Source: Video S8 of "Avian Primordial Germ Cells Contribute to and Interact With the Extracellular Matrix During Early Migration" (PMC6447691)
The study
The authors profile matrix genes in quail PGCs, film PGCs and matrix in living embryos, and test what integrin β1 receptors do by injecting CSAT, an antibody that blocks their binding to matrix.

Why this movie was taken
It is the post-injection half of a before/after pair (the before film is Video S7). It shows the central germinal crescent, an extra-embryonic region, of a cultured HH5 transgenic quail embryo after CSAT injection (174 µg/ml) and about 1-2 h recovery. Blue: nuclei (H2B-Cerulean). Green: cell bodies (Dendra2). Red: fibronectin, labelled by an injected AlexaFluor 594 antibody. All cells carry the transgene; PGCs are larger and brighter, single or in clumps. Single panel, anterior up, embryo toward the bottom. Projection of 3 confocal slices (2.3 µm each), every 1.5 min for 24 min. Scale bar stated as 25 µm, but Video S7 states 50 µm, so treat it with caution.

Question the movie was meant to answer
How do PGCs move and change shape, if at all, after integrin β1 is blocked?

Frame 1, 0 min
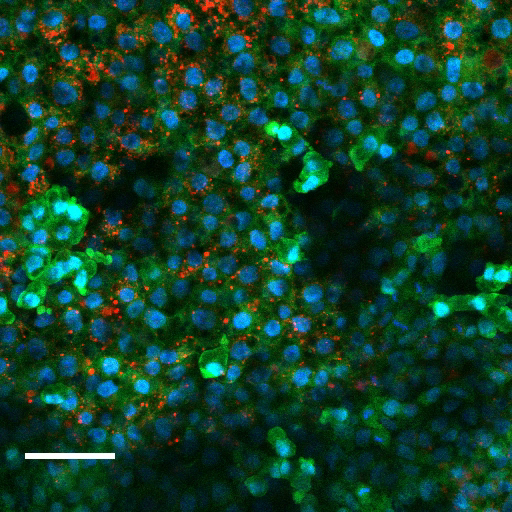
The quail germinal crescent is an extra-embryonic zone anterior to the embryo where primordial germ cells (PGCs) gather before, at later stages, entering the blood vessels and travelling to the gonads. Here PGCs, marked by strong Dendra2 and H2B-Cerulean, sit singly and in clumps among a near-continuous sheet of dimmer somatic cells. Cells normally use integrin β1 to grip fibronectin, transmit actomyosin force to it and help assemble it into fibrils. CSAT blocks that grip, so the film asks whether PGCs still move and reshape without it; zebrafish PGCs, for example, advance by contraction-driven blebs without specific adhesion to their substrate [PMC8260996].

One to two hours after injection, PGCs remain cohesive and far from uniformly round. A large cluster has chains of small round buds at its edge, probably blebs, although shed fragments are possible. A lone PGC has its nucleus at one end and a narrow projection at the other, suggesting polarity, and another group toward one side is stretched into a strand. Fibronectin appears mostly as puncta around somatic cells, ringing some nuclei, rather than as long fibres. The before film (Video S7) shows much the same puncta and rings, so they cannot be put down to CSAT; antibody uptake or small pericellular deposits could explain them. One frame cannot show whether any PGC is moving.

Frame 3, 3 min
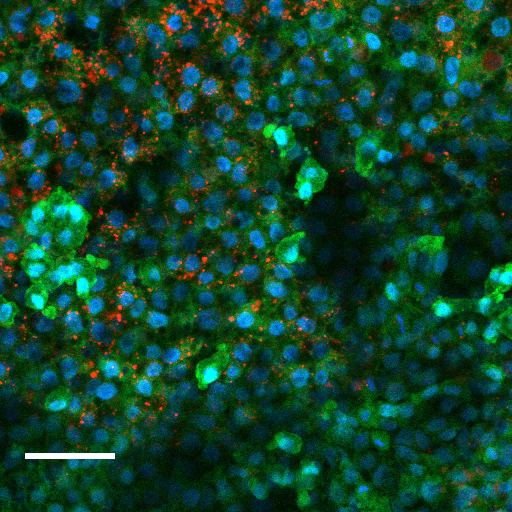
Without normal integrin β1 grip, the PGCs still reshape within minutes, so their cortex remains active, although none has clearly travelled a cell length. The lone PGC draws its narrow projection into a broader lobe and becomes obliquely elongated, its nucleus still at the opposite end. That nuclear end is active too: it bulges at 2 min and carries a small round bud at 3 min, probably a bleb, on the side facing the embryo. Another PGC near the middle spreads into a wedge with a pointed corner and a small bud, while one closer to the embryo loses its elongated end and becomes more compact. Actomyosin contraction pushing cytoplasm around probably drives these changes, though rotation or slipping out of the thin section could contribute.

Contacts are changing too: the bridge between the upper PGCs thins until a gap appears, which could mean detachment or loss of focus. The cluster's buds regroup but persist, weakening the bleb reading, since a bleb typically retracts over 1-2 min [PMC4632591]; slow blebs or attached fragments remain possible. Bar-shaped mitotic chromatin in somatic cells argues against general toxicity. Fibronectin remains punctate.

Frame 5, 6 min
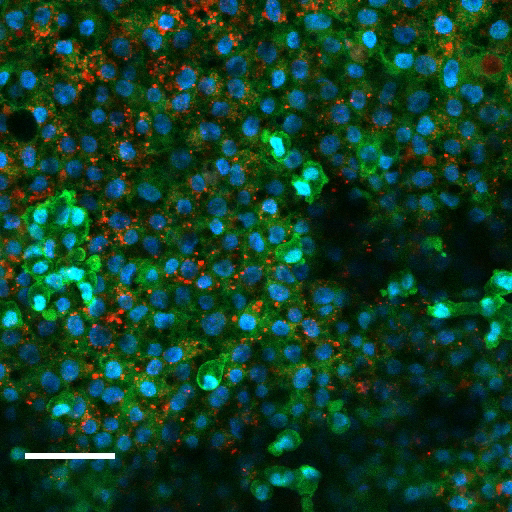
The PGCs keep remodelling their surfaces, and one has begun to shift, so blocking integrin β1 has left the cortex active and may not have abolished movement. Against neighbouring somatic nuclei, the lone PGC's nucleus has moved toward the embryo by about half the cell's diameter since the start, only just beyond the scatter among somatic nuclei; the other PGCs have hardly moved. The cell also rounds into a teardrop. By 4 min its broad lobe has given way to a swollen body and a thin tail, and the bud at its nuclear end has gone, as expected of a bleb. By 6 min the tail is narrower, trailing behind the nucleus-bearing end. Cortical tension probably draws cytoplasm into the body while the tail stays tethered to something, perhaps a neighbour or residual matrix.

The larger of the upper PGC profiles encloses two nuclei, so it may be two tightly apposed PGCs or recent daughters; one nucleus swings outward and the margin becomes jagged. Farther toward the side, small buds appear at both ends of another pair by 4 min and persist, so they may be slow blebs.

The optical section has probably shifted in depth: several mitotic figures fade together as much of the somatic sheet dims. The large cluster's clearer outlines and the shrinking PGC patch nearby therefore need not mean loosening or retraction. The 3 min mitoses may also belong to another layer, so they say little about PGC health.

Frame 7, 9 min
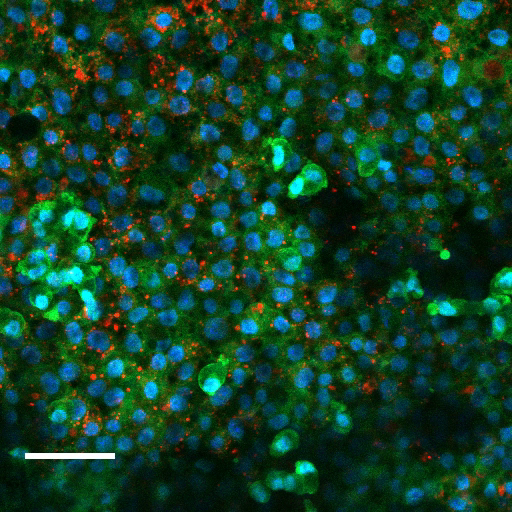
The PGCs continue to deform and at least two now shift relative to the somatic sheet, so losing normal integrin β1 grip appears to spare cortical contractility and perhaps some slow movement. The lone PGC's tail shortens into a stubby, bright knob as the body rounds, and it is now displaced toward the embryo by a little over half its diameter, its nuclear end leading. Small, brief points appear at that leading end at 8 and 9 min, so protrusion is not confined to the tail; tension is probably drawing the tail in. The single upper PGC also starts moving toward its two-nucleus partner, gaining several micrometres on nearby somatic nuclei. That partner smooths its jagged margin into a mostly rounded outline by 9 min, so those protrusions were short-lived.

In the large cluster, one apparent bud shows a nucleus by 8 min: it was the cap of a whole PGC, correcting my earlier bleb-or-fragment reading for that one. Two other buds turn from round to angular, suggesting pliable protrusions or cell parts being pulled. Toward the side, the stretched PGC gains a rounded knob at its tip, probably a bleb, and a nearby small sphere brightens as its parent patch fades, perhaps a fragment or just a depth change. Fibronectin stays punctate.

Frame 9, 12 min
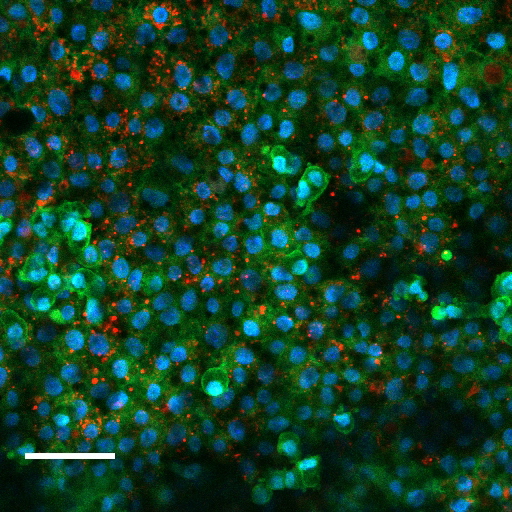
The PGCs keep cycling between rounding and protruding, which points to a still contractile cortex, and two of them slowly outpace the drifting somatic sheet. The lone PGC loses its last knob between 10 and 12 min and becomes nearly spherical, its nucleus still pressed to the embryo-facing end; it has now shifted about two thirds of its diameter that way. Cortical tension has probably finished drawing the tail in, although a thin remnant could lie outside the section.

In the upper group, the two-nucleus profile that had smoothed by 9 min roughens again at 10 min, then stretches obliquely with a tail at one end by 12 min. The single PGC draws level with a somatic nucleus that it earlier lay behind, having covered nearly its own diameter toward the partner since the start. Its own nucleus changes from bar-like to rounder and a small bud appears beside it. Crawling between the somatic cells, or being pulled by a partner just outside the section, could both produce this.

One pointed corner of the large cluster gives way to a rounded, thin-edged bulge, perhaps local swelling or a cell entering focus. The stretched PGC's terminal knob has grown over more than three minutes, unlike a fast bleb, so it may be a slow bulge or a fragment forming. Fibronectin remains punctate.

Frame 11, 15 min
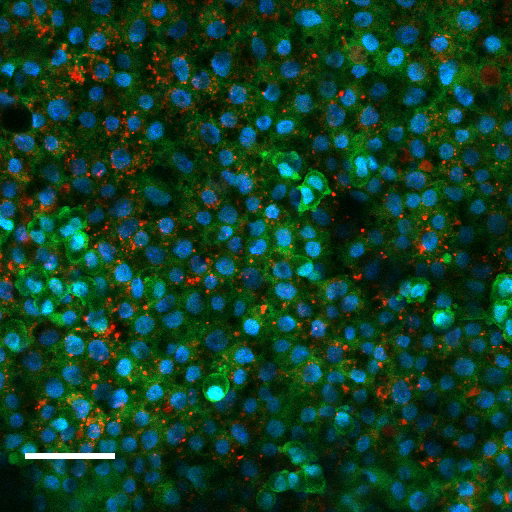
Without normal integrin β1 grip, the PGCs can still shift their contents within themselves and, in a few cases, their whole bodies relative to the somatic sheet. The stretched PGC shows the internal shift best: its nucleus moves into the terminal knob by 14 min, and that end rounds up by 15 min. This corrects my fragment suggestion, since the knob became part of the cell body. Cortical contraction probably drove cytoplasm and nucleus forward. The strand to its neighbours fades to a faint thread, but the large cluster dims over the same minutes, so much of the strand may simply lie outside the section and I cannot say it has collapsed.

The lone PGC regrows a small bud opposite its nucleus by 14 min, followed by several tiny ones, so that pole protrudes again, probably through blebbing, even as the body continues toward the embryo. In the upper group, the two-nucleus profile's tail persists at 14 min and then shortens into a compact, jagged outline, while the single PGC draws out a point toward it and keeps closing the gap, its nucleus passing the neighbouring somatic nucleus. The pointed end faces the direction of travel, as a leading protrusion would. The large cluster's fading edges could simply reflect a focus shift, and fibronectin remains punctate.

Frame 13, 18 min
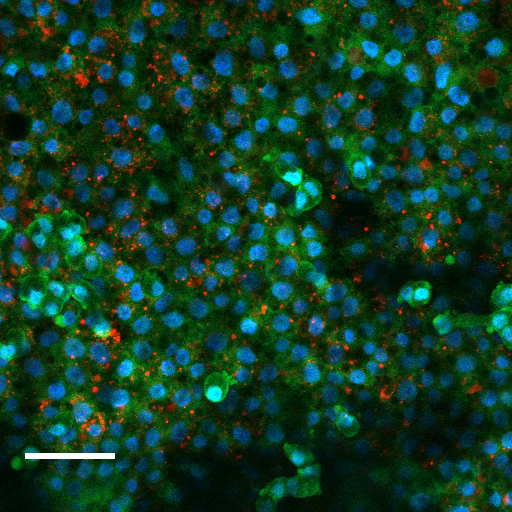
The PGCs still alternate between protruding and rounding, and by now three have clearly moved against the somatic nuclei around them, so slow displacement persists with integrin β1 blocked. The single upper PGC has travelled about one and a half of its diameters toward the embryo since the start, passing a somatic nucleus and coming to abut its two-nucleus partner, which itself smooths by 16 min and stays rounded, as if cortical tension has drawn its protrusions in. A PGC near the middle, which had kept to its place for most of the film, sends its nucleus to the embryo-facing end between 16 and 18 min and its outline follows past a somatic nucleus: about half a cell diameter in a few minutes. Internal contraction pushing the nucleus forward would fit.

The lone PGC broadens away from its nucleus and carries a cluster of tiny buds at that pole, behind its slow shift toward the embryo. The stretched PGC's strand to its neighbours is faint at 16 min and broad and obvious by 18 min as the large cluster brightens too, so the link probably persisted just outside the section, although re-extension is possible. In the pair toward the side, a bud appears at 16 min and is gone by 18 min, fitting a fast bleb. Fibronectin remains punctate.

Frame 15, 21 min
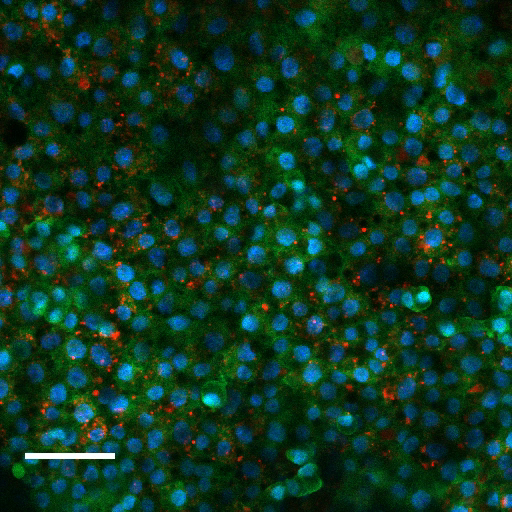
The PGCs keep rounding and reshaping, and the displaced ones hold their gains before a depth shift cuts the view short. By 20 min the wedge-shaped single upper PGC has become a smooth oval, its nucleus at the end touching the two-nucleus partner it has closed on, and the top cell of the group nearest the embryo has lost its pointed corner. Cortical tension probably drew both in. The PGC near the middle continues past its somatic neighbours by 20 min, its nucleus leading, then fades over another somatic nucleus. The lone PGC's budding pole turns broad and jagged while its nucleus stays at the embryo-facing end, so its polarity persists.

By 21 min widely separated PGCs dim together, while somatic nuclei emerge in formerly dark areas. This fits a focal shift, not coordinated departure, and suggests that many PGCs lie at a different level from those somatic cells. PGCs and the somatic sheet may therefore slide past one another, but the upper and middle PGCs moved at different times and by different amounts, which a single sliding layer would not produce. The lone PGC's fewer buds and the stretched PGC's fainter strand at 21 min cannot be read as retraction. Fibronectin remains punctate.

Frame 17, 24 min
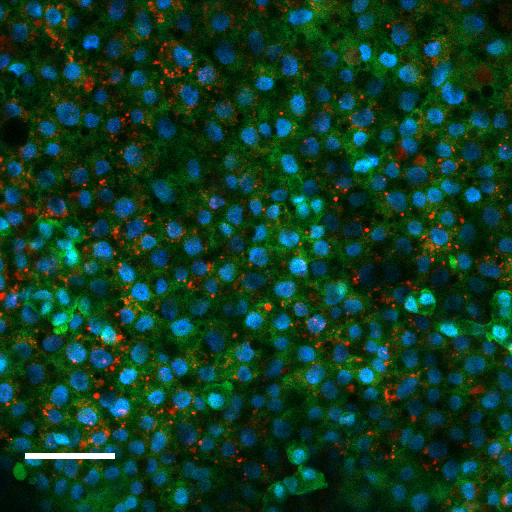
The PGCs end the film still cycling between rounding and protruding, with a few clearly displaced from where they began. The lone PGC lies about one cell diameter closer to the embryo relative to somatic nuclei than at the start; it becomes more compact around its nucleus and carries a distinct lobe at the opposite, trailing pole by 24 min. The three nuclei of the upper PGCs, still dim, now lie close together. In the group nearest the embryo, the top cell rounds up by 22 min, while the smooth lobe of the cell below turns into an angular wedge by 24 min. These opposite changes in neighbours point to local cortical contraction and protrusion rather than one shared drift.

The large cluster and a small side fragment brighten again, supporting a focal shift at 21 min; the cluster's bright double bud may simply have come back into view, and the cluster has not clearly outrun the tissue drift. The stretched PGC's strand is clear again, so that contact probably persisted.

Fibronectin puncta ring a somatic nucleus, as they have around several since the first frame, perhaps as internalised antibody or pericellular deposits. Overall, shape change and slow displacement continue with integrin β1 blocked as far as CSAT blocks it; the film cannot show how complete that block is.

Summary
PGCs gather in the germinal crescent before later entering the blood vessels. Integrin β1 normally couples actomyosin force to fibronectin, and CSAT should block that grip. The treated PGCs stayed cohesive and kept reshaping. The lone PGC drew in its tail and was nearly spherical by 12 min, then budded again at the same pole from 14 min and carried a lobe there at 24 min. Brief buds also formed at its nuclear end at 3 and 8-9 min. The stretched PGC kept a strand to its neighbours, although focus sometimes hid it.

A few PGCs also moved against neighbouring somatic nuclei. The lone PGC shifted toward the embryo by about one cell diameter over 24 min (about 16 µm if the bar is 50 µm, which the cell sizes favour). The single upper PGC covered about one and a half diameters by 18 min and closed on its two-nucleus partner. A PGC near the middle hardly moved until 15 min, then went about half a diameter in 3 min and further by 20 min. The large cluster did not clearly outrun the tissue. Fibronectin stayed punctate, as it already is in the before film.

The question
Mostly answered for this embryo. PGCs clearly change shape after CSAT: the lone cell at 0, 6, 12 and 18 min and the upper cells at 6, 12 and 18 min show rounding, protrusion and repositioned nuclei. Some also move slowly: the upper single PGC passes a somatic nucleus between 6 and 18 min, and the middle PGC does so between 15 and 18 min. Their different amounts and timing argue against one sliding PGC layer, though local sliding cannot be excluded. Focus shifts, especially at 21 min, limit later tracking.

In the before film (Video S7), the PGCs that could be followed mostly drift with the somatic sheet, shifting by roughly a cell diameter or less relative to it, and many are rounder. CSAT therefore brings no visible loss of shape change or movement here. The two films show different cells and depths in one embryo, so they cannot show that CSAT increases movement. An injected control antibody and proof of block are still needed, because residual integrin activity is possible.

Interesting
1. The lone PGC's longest-lasting protrusions lie opposite its nucleus, yet its body shifts the other way, toward the embryo, with only brief buds at the leading nuclear end. The persistent pole may be a trailing, uropod-like end. In zebrafish PGCs, blebs point in the direction of migration [PMC8260996], so this would be a different arrangement. I am fairly sure of the polarity and direction, less of the cause. Full-depth stacks with actin and myosin reporters, tracked against somatic nuclei, would test it.

2. The single upper PGC closes the gap to its partner, and their three nuclei lie close together at 24 min, while a strand joins the stretched PGC to its neighbours. Cell-cell adhesion, perhaps cadherin-based, may pull PGCs together when matrix grip is weak. I am fairly sure of the approach, but the mechanism is a guess. Blocking cadherins, or cutting the strand by laser and watching for recoil, would test it.

3. Fibronectin puncta ring several somatic nuclei from the first frame, and similar rings are present before CSAT, so they are not a sign of the block. They could be endocytosed antibody or pericellular matrix. I am sure of the pattern but not its origin. Lysosome markers, fixed-tissue fibronectin staining and a labelled control antibody would separate these.

